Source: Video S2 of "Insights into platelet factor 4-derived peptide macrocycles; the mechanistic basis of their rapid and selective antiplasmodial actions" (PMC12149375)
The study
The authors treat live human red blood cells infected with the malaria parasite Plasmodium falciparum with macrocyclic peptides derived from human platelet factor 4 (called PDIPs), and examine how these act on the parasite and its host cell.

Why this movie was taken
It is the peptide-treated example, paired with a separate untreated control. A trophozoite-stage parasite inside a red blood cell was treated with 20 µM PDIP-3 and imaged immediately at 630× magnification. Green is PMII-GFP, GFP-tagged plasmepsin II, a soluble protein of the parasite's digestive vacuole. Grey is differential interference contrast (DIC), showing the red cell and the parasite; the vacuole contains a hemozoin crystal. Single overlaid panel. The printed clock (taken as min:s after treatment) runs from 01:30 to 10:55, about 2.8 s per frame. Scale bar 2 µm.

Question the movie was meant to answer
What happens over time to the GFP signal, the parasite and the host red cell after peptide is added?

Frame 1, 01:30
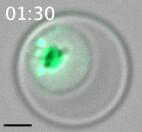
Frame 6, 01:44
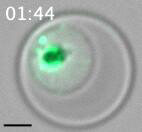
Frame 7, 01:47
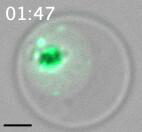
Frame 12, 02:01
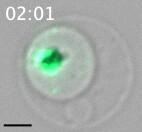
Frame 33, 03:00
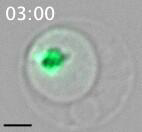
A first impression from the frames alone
Membranes fail in a fixed outside-then-deep-inside order, sparing the one between. Seen: the host loses its haemoglobin contrast at 01:47-02:01. The digestive vacuole releases PMII-GFP about two minutes later, at 04:00-04:03. The parasite's bounding membranes hold that protein to 10:55. A peptide that simply lysed each membrane it met should open the parasite's surface before or with the vacuole. Skipping it suggests that membrane composition, peptide accumulation in the acidic vacuole, or photosensitisation beside hemozoin sets which membrane fails (inference). One cell cannot separate these. In the companion movie, apparently the untreated control, the host also lyses, so vacuole rupture is the more peptide-specific step.

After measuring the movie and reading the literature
Red cell empties before parasite's digestive vacuole bursts
In one peptide-treated malaria-infected red cell, the paper's own example, the red cell loses its haemoglobin about two minutes before the parasite's digestive vacuole bursts, although the paper says the red cell stays intact; an untreated cell also loses its haemoglobin, so the peptide cannot be named as the cause.

What cannot be settled comes first. The cause of host lysis needs counts of treated and untreated cells under matched light; the movies hold one untreated cell, and it lyses too. A tight parasite surface needs a small dye; there is none. Comparing GFP fading with bleaching was tried and was inconclusive.

What is seen, in one cell, is clear. The dark haemoglobin of the host disappears over about four frames from 01:47. The parasite outline reverses contrast, as expected if the surrounding fluid thins, and a ghost outline stays. The crystal's sharpness dips for one frame and recovers, so defocus is not the cause. About 133 seconds later, at 04:00, GFP floods the parasite within one or two frames and stays largely inside its outline, with a steep halo that looks like blur.

Measuring added a point. The parasite grows from roughly 16-18 to 22.6 square micrometres between host loss and rupture, then stops; the green radius shows no later growth. The first step of this growth is uncertain because contrast flips. The paper's average over 58 parasites, given a close analogue, puts swelling after rupture, so this cell is an exception and not a refutation.

The paper says the host membrane remained undamaged. Its Fig. 4b shows the ghost at 1:50, before release at 3:36, without comment. The untreated host loses its darkness at 06:46, where the legend speaks of focus.

The first reader's order therefore holds for this cell, but 'fixed' does not. The other treated movie, S3, begins with a host already pale and releases GFP at frame 20; it fits but shows no host transition. Its GFP reaches almost to the outer outline, so retention by the parasite is clear in one of two treated movies. Nor does the control movie show a vacuole surviving lysis, its GFP having gone. The case for a peptide-specific vacuole step rests on the authors' counts, 0 of 87 untreated against 53 of 58.

I think light or handling most likely lysed this host, perhaps helped by peptide, with the vacuole opening as a separate peptide effect; this is inference. Red-cell damage before parasite damage is known from NK-cell attack, where parasitophorous vacuoles persist in ghosts. What is left as new is that order in a PDIP-treated cell, in the very movie offered for an undamaged host. Its value is as a correction to check.

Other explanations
1) PDIP-3 opens the host membrane, then the vacuole, sparing the parasite surface to GFP-sized protein (about 25%). For: earlier host loss than in the control; GFP retained in this cell. Against: the untreated cell lyses too; retention unclear in S3; cause untested; Fig. 5c (PDIP-1) shows no change in infected-cell area. 2) Focus change imitates host loss (authors' legend for the control; under 5%). For: sharpness dips briefly (37.2 to 31.3 treated, 31.9 to 27.2 untreated), and the late untreated value is 25.8. Against: interior darkness vanishes for good, the fringe reverses and a ghost outline stays. 3) Host lysis, by exposing and swelling the parasite, leads to vacuole rupture (about 15%). For: swelling precedes rupture. Against: size is nearly level from about frame 36 to 53, some 48 s before rupture. 4) Slow hidden vacuole leak before 04:00: not excluded; the step itself is real. 5) Light damage beside hemozoin ruptures the vacuole: disfavoured by 0 of 87 untreated, if light was equal; untested here.

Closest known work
PMC12149375 (opened): same cell; vacuole rupture with retained GFP reported, host lysis denied. PMC10659167 (opened, nearest independent): live imaging of NK-cell attack shows red-cell membrane damage before parasite damage, with intact parasitophorous vacuoles inside ghosts. Same: outer membrane first, parasite compartment persists. Differs: NK cells instead of a peptide, no digestive-vacuole step in passages read. Left as new: host loss before vacuole rupture in a PDIP-treated cell, with swelling between. PMC13004495 (opened): LL-37 selectively haemolyses infected cells; no order of internal events in passages read. PMC3638032: tried, not available. Searches for light-induced lysis found no matching paper, which is not proof of absence.

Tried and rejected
Focus loss as main cause of host fading: rejected. Repeated frames: none. Swelling triggered by rupture in this cell: not seen by two edge measures and the green radius. GFP leak by comparing decay with bleaching: inconclusive, the earlier claim that fading matches bleaching is withdrawn. Control as proof that vacuoles survive host lysis: rejected, no GFP left. Host rim moving outward (48.6 to 53.7 px, right-lower side only): not claimed, could be drift or contrast change.

